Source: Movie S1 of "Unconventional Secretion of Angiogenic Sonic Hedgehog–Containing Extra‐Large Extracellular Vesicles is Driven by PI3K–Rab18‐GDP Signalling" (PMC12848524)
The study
The authors use human mesenchymal stem cells and mouse NIH3T3 fibroblasts to ask how cells make and release extra-large extracellular vesicles (XLEVs, over 600 nm across) containing the signalling protein sonic hedgehog (SHH), and test the roles of Rab proteins, Hsp90 and the ceramide-producing enzyme nSMase2.

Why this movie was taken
It compares drug treatments in live NIH3T3 cells transduced with SHHN-EGFP, the N-terminal part of SHH fused to EGFP (shown in white on black). Four panels: DMSO (vehicle control, top left); CID1067700, a Rab inhibitor, 40 µM, 24 h (top right, label boxed); CID1067700 plus the Hsp90 inhibitor TAS-116, 0.5 µM, 48 h (bottom left); CID1067700 plus the nSMase2 inhibitor GW4869, 1.25 µM, 24 h (bottom right). Spinning disk confocal, one image every 5 s, spanning 100 s; no clock is printed. Scale bar 50 µm.

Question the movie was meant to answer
Do fluorescent particles appear and move in the culture medium around the cells, and does this differ between the four treatments?

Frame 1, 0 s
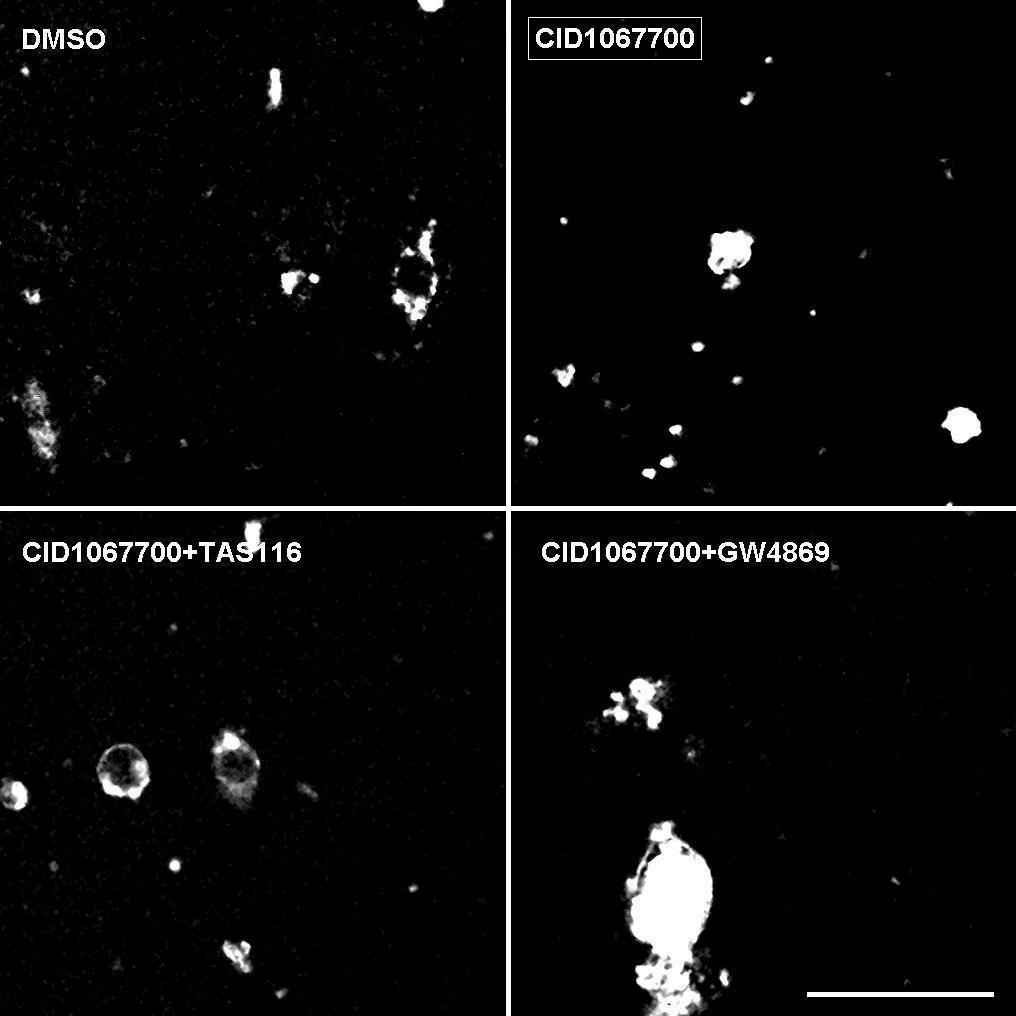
These NIH3T3 fibroblasts make SHHN-EGFP, the signalling part of sonic hedgehog fused to EGFP, so the signal reports where this cargo sits, in cells or in material they have shed. Secretory cargo normally passes through the ER and Golgi, and some reaches endosomes. Rab GTPases direct that traffic. CID1067700 competes for the nucleotide-binding site of Rab7 and also blocks other small GTPases (PMC4527730), so it could divert cargo from lysosomes toward release; in other cells, losing Rab7 raises secretion of large vesicles (PMC10439183). From other work, Hsp90 can help multivesicular bodies fuse with the plasma membrane, and nSMase2 makes ceramide that promotes vesicle budding. Adding TAS-116 or GW4869 therefore asks whether release under Rab inhibition needs either activity.

At the start, the clearest DMSO cell holds SHHN in clumped compartments around a dark, unlabelled area, probably its nucleus. Other SHHN material lies apart from it: a bright cluster with a small companion 25-30 µm away and a rod about 11 µm long. Under CID1067700, several compact particles a few micrometres across lie apart from two larger bright bodies, as expected for XLEVs, though saturation may enlarge them and some could be parts of dim cells. With TAS-116, two cells keep SHHN at their periphery and in patches, with few separate particles. With GW4869, one intensely loaded cell adjoins vesicle-like clusters, perhaps retained cargo. A single frame cannot show whether any particle floats free; motion must test that.

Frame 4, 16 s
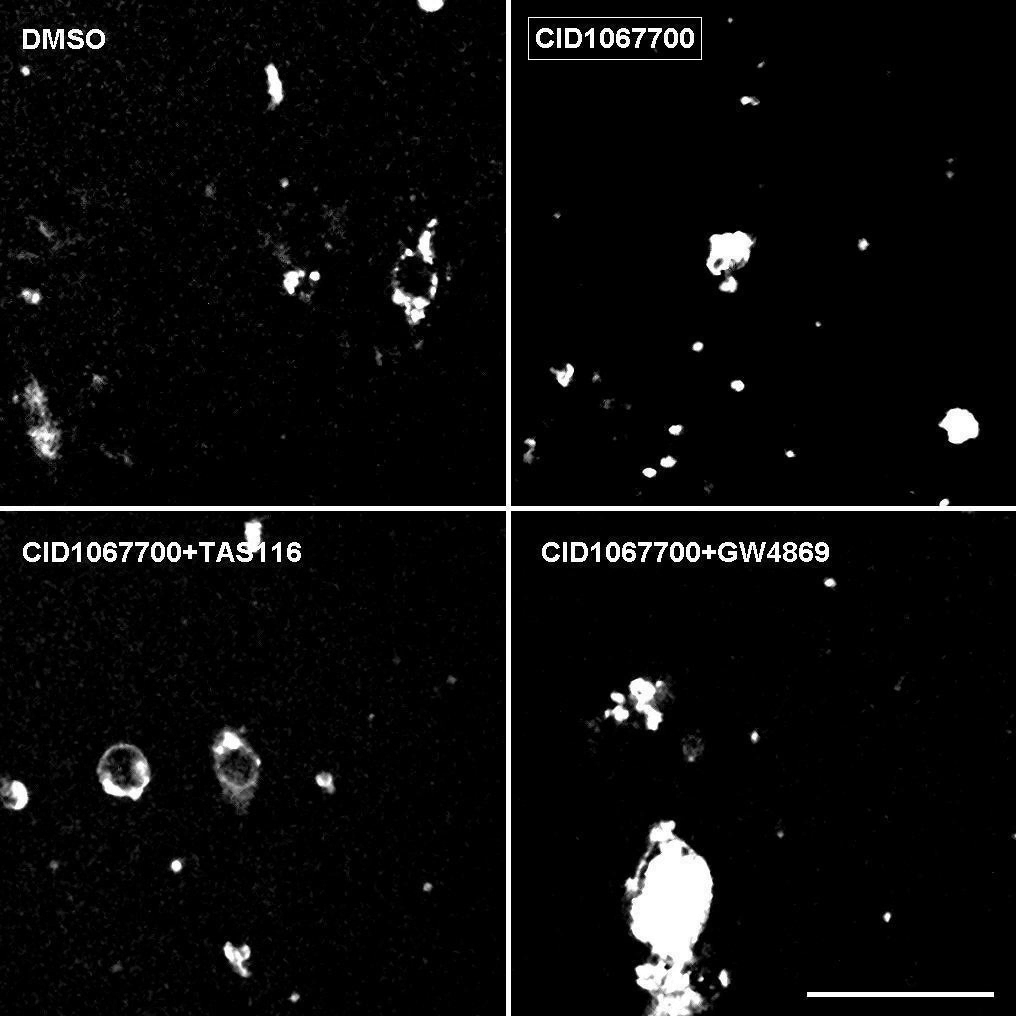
Some SHHN-bearing particles now behave as loose bodies in the medium. Beside the end of the GW4869 label, one dim at the start comes into focus by 5 s, shifts about 5 µm by 11 s, then only about 1 µm by 16 s. A second GW4869 particle, far from it, travels about 10 µm in the same general direction in 16 s. With TAS-116 at least three particles move about 4-5 µm, also sharing a direction; one of them, beside the second cell, brightens as it goes. Shared directions point to slow flow of the medium, with Brownian motion probably making the steps uneven.

Under CID1067700, several particles brighten, dim or appear near their earlier positions, probably moving through the thin optical section rather than gaining cargo. Others, including the lower group of three, hardly move and are probably attached to cells or substrate. In DMSO only an occasional faint spot is new. TAS-116 therefore does not abolish particles. The cells keep their SHHN pattern and no particle is seen leaving one, so these appearances are not evidence of release, and 16 s is too short to rank treatments.

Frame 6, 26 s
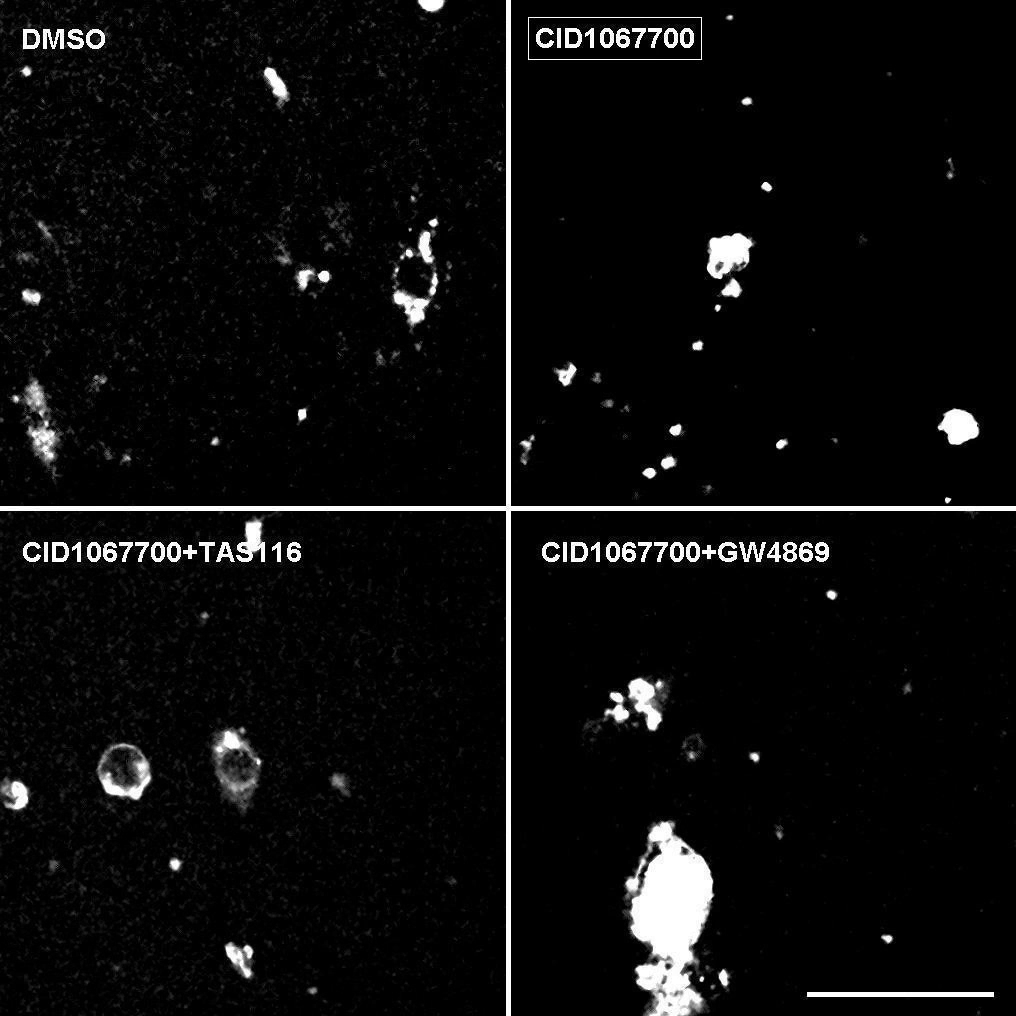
SHHN-bearing particles continue to move through the medium while most cell-sized bodies stay put. With TAS-116, three separate particles shift the same way by about 4-7 µm over 10 s, two fading as they leave focus. With GW4869, three others shift together in another direction by about 3-6 µm, while the bright cell does not move. Such shared directions favour fluid flow with Brownian jitter on top. The GW4869 particle followed earlier dims at 21 s and rebrightens, fitting a brief excursion through the focal plane.

Under CID1067700, one particle appears above the central bright body as another below it vanishes. A small one emerges just beneath that body but then moves about 3 µm closer to it, so budding is not shown. The lower three remain fixed.

DMSO also has mobile material: a bright particle enters by 26 s, with a smaller one near it, and the small cluster near the ringed cell drifts about 3 µm. Particles are therefore not unique to Rab inhibition; any difference probably lies in number.

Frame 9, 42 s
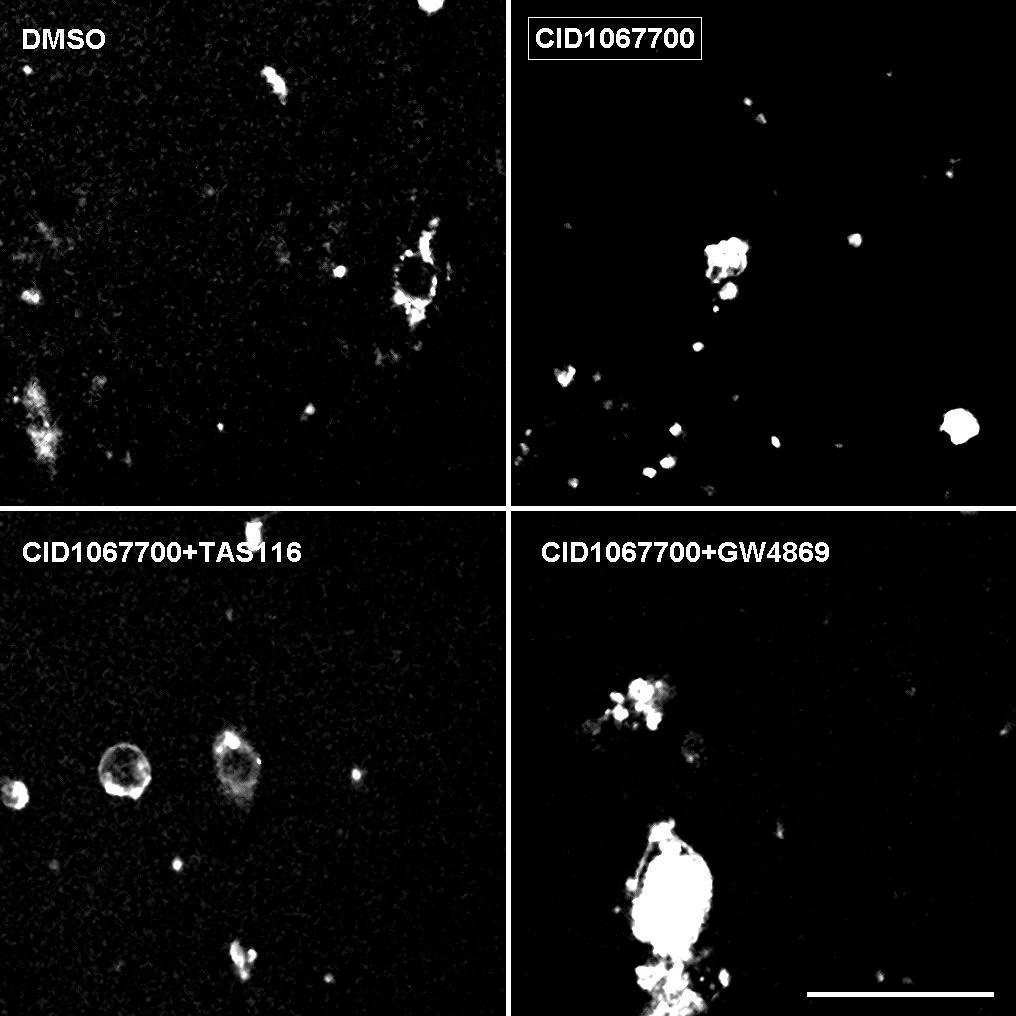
SHHN-bearing particles keep drifting through the medium in the DMSO, TAS-116 and GW4869 panels, and the shared direction within each strengthens the flow reading. With TAS-116, three loose particles shift the same way again, by 5-7 µm in 16 s; the one beside the second cell sharpens as it enters focus, while another barely moves and is probably attached. With GW4869, one slides about 10 µm, some 40 µm clear of the bright cell, and two others are lost from focus. A tiny particle beside that cell is in focus only at 42 s, so it cannot be called a detachment; counts in one thin section fluctuate without release or uptake.

In DMSO, the "cluster" near the ringed cell is at least two bodies: one fades while its partner moves about 4 µm toward that cell. Two other particles drift in the same general direction.

Under CID1067700, new particles enter the plane, one bright only at 37 s, while the lower three do not move and the particles beneath the central body stay close to it. No common drift is evident there. The cells' own SHHN is essentially unchanged, and no particle visibly detaches, so most were probably released before imaging.

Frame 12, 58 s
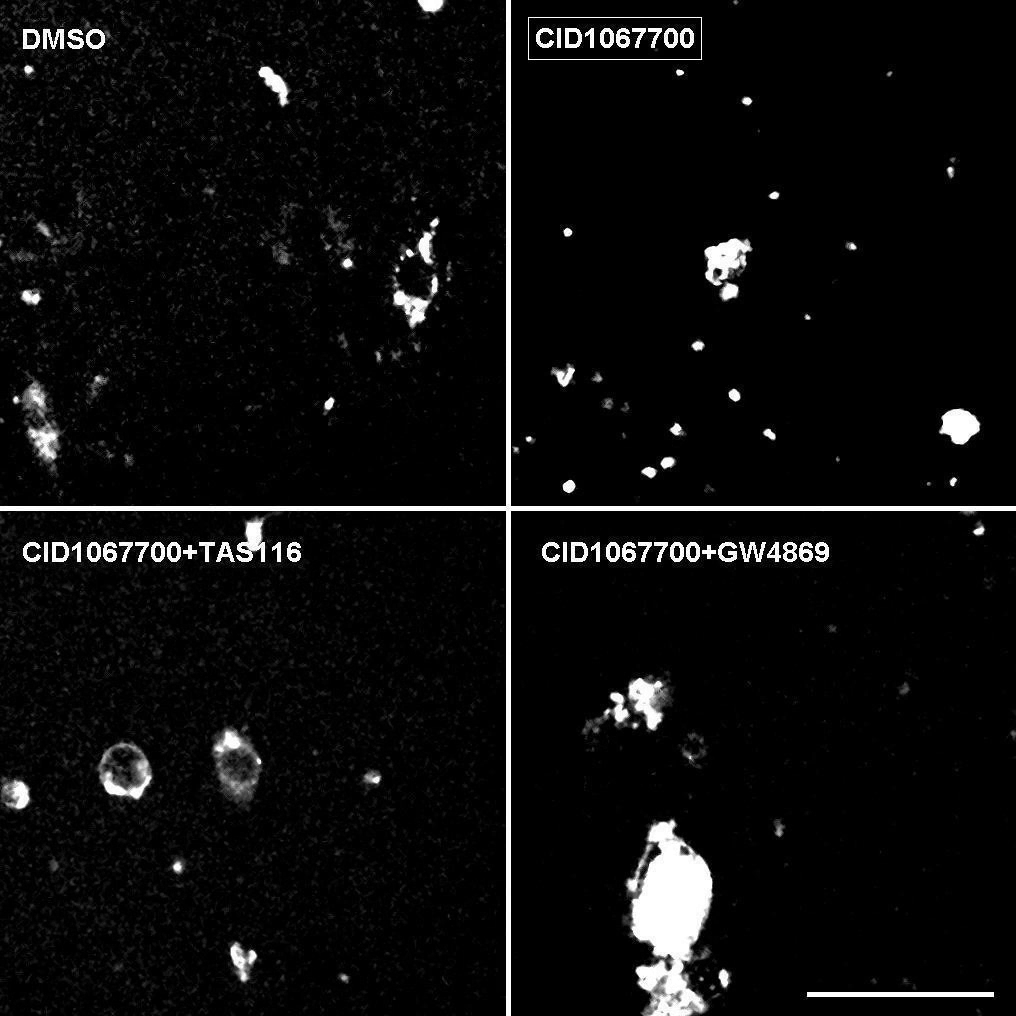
Rab-inhibited cells are surrounded by the richest population of separate SHHN-bearing particles, and several more enter the focal plane here. One between the central body and the lower three becomes bright almost in place, and one at the far side of that body flickers before becoming bright, so vertical motion is likelier than cargo gain. Two others move only 2-3 µm, in diverging directions, suggesting that Brownian motion dominates under CID1067700 rather than the shared flow of the other panels. The small particle beneath the central body vanishes by 53 s, so it was probably not tethered; its larger neighbour stays. The central body itself has crept about 2 µm since the start while the other large body has not, so it is probably only loosely held.

With TAS-116, two particles each drift about 4-5 µm the same way while a third stays fixed. In DMSO, two move 3-6 µm together and another is lost from focus. With GW4869, a bright particle appears far from the loaded cell by 58 s, so its source is unknown. Dim SHHN beads beside the GW4869 vesicle cluster now join it as a faint strand, which could be a process entering focus or cargo spreading along it. The cells otherwise keep their SHHN pattern. The higher count under CID1067700 fits enhanced earlier release, but one field cannot establish it.

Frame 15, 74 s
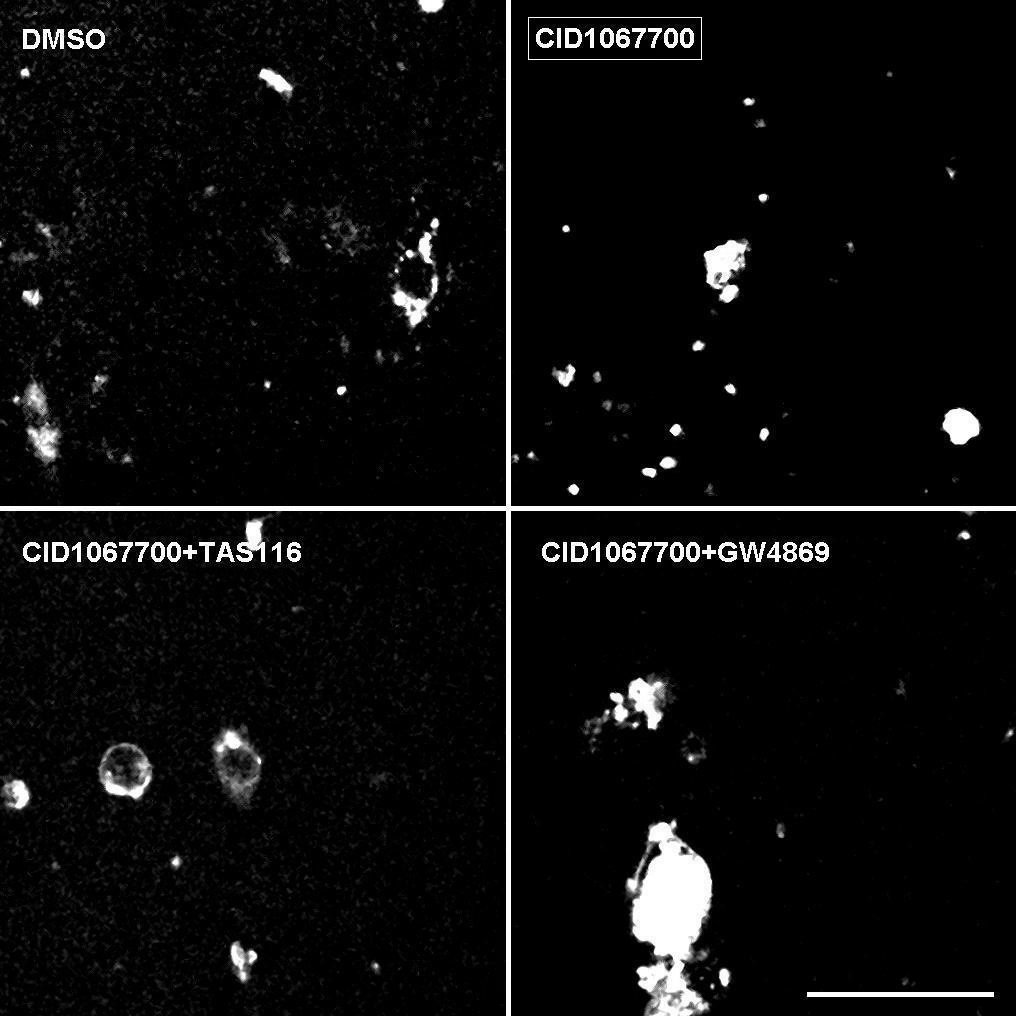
SHHN-bearing particles remain suspended in the medium, and their small, uneven movements under CID1067700 further support Brownian motion there. Four particles around the central body shift up to about 3 µm in 16 s, three of them roughly the same way and one nearly opposite. A freely diffusing vesicle one to two µm across would typically wander around 4-6 µm in that time, so some may be larger or slowed near the substrate. Several others dim or vanish, while the lower three stay fixed. A faint particle reappears beneath the central body, perhaps the one lost by 53 s; that fits movement in and out of focus better than new budding.

With TAS-116, one particle travels about 9 µm in a steady direction, suggesting flow, while that beside the second cell fades almost completely. In DMSO, one moves about 5 µm toward the ringed cell. A smaller one, followed on and off since 26 s, returns to focus by 63 s and drifts about 6 µm the same way, while the partner of the old cluster fades. With GW4869, one drifts about 4 µm while that beside the loaded cell barely moves. Cellular SHHN is little changed apart from the strand beside the GW4869 cluster, which stays brighter, and CID1067700 alone still shows the most separate particles.

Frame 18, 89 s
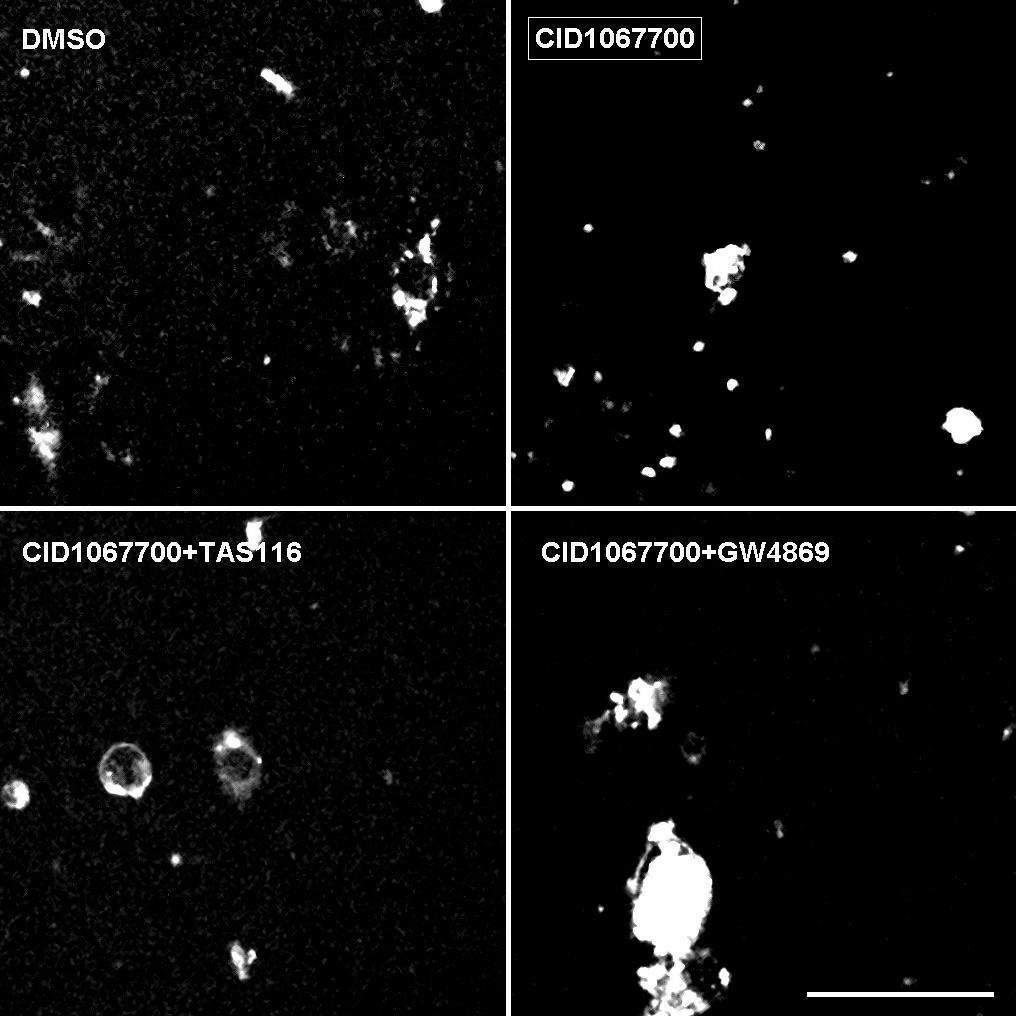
Under CID1067700, some SHHN-bearing particles now move as far as unattached vesicles should. A dim one above the central body shifts about 5-6 µm toward that body, and another to one side probably moves about 6 µm roughly at right angles to it after briefly leaving focus. Those distances suit free diffusion of a vesicle one to two µm across, and the different directions argue against one current carrying them, though local flow is possible. Another brightens strongly over 10 s while moving about 3 µm, probably rising or sinking into focus. The particle just above the central body is lost by 84 s, two small ones appear only briefly, and the lower three remain fixed.

In DMSO, one particle drifts steadily about 6 µm while its brighter neighbour disappears by 79 s. A compact spot also becomes bright within a dim, hazy patch beside the ringed cell, probably an out-of-focus cell; it could be a compartment coming into focus or a particle passing over. With TAS-116, one dim particle enters focus, another leaves, and the bright one below the cells stays still. With GW4869, a tiny particle is visible beside the loaded cell only at 89 s, so detachment is not shown. Cellular SHHN is otherwise little changed, and CID1067700 alone keeps the most separate particles.

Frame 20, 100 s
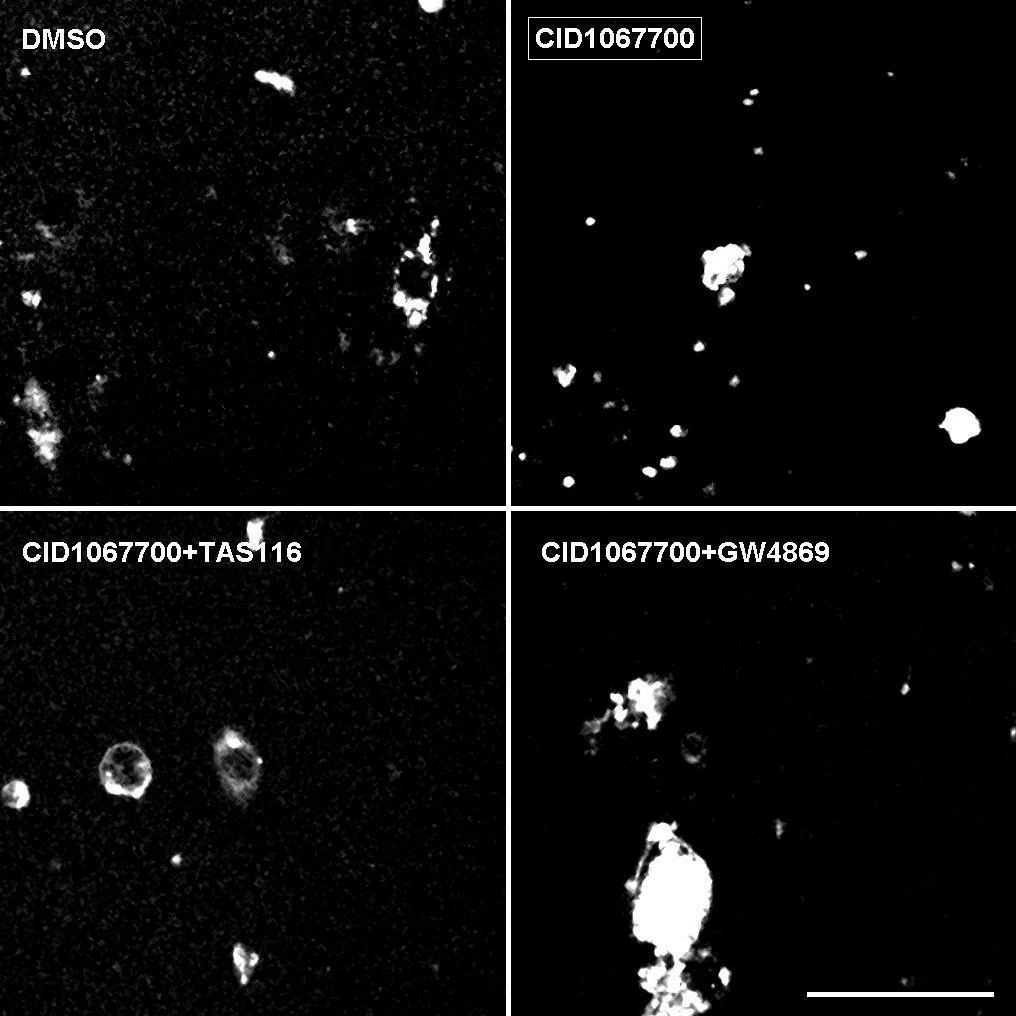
SHH-bearing particles keep moving in the medium to the end, with no visible detachment from a cell. Under CID1067700, a small particle beside the central body returns to focus by 95 s and then moves about 3 µm; another nearby appears only at 95 s. The particle farther out shifts about 3 µm in 10 s, while the lower three stay fixed. The bright particle beneath the large body has a short point at 100 s, too brief to call budding.

With GW4869, one particle moves about 4-5 µm as another joins it in focus, and the tiny one beside the loaded cell dims at 95 s and is gone by 100 s. The strand beside the vesicle cluster is now clearly brighter than at the start. With TAS-116, a dim particle probably moves about 8 µm. In DMSO, one shifts about 2 µm, and the spot in the hazy patch beside the ringed cell brightens further without moving far.

Overall, mobile particles occur in every condition but are most numerous under CID1067700 alone. Fewer with TAS-116 or GW4869 would fit Hsp90 and nSMase2 supporting release, but cell number, SHHN expression and treatment time may differ, and single fields cannot prove it.

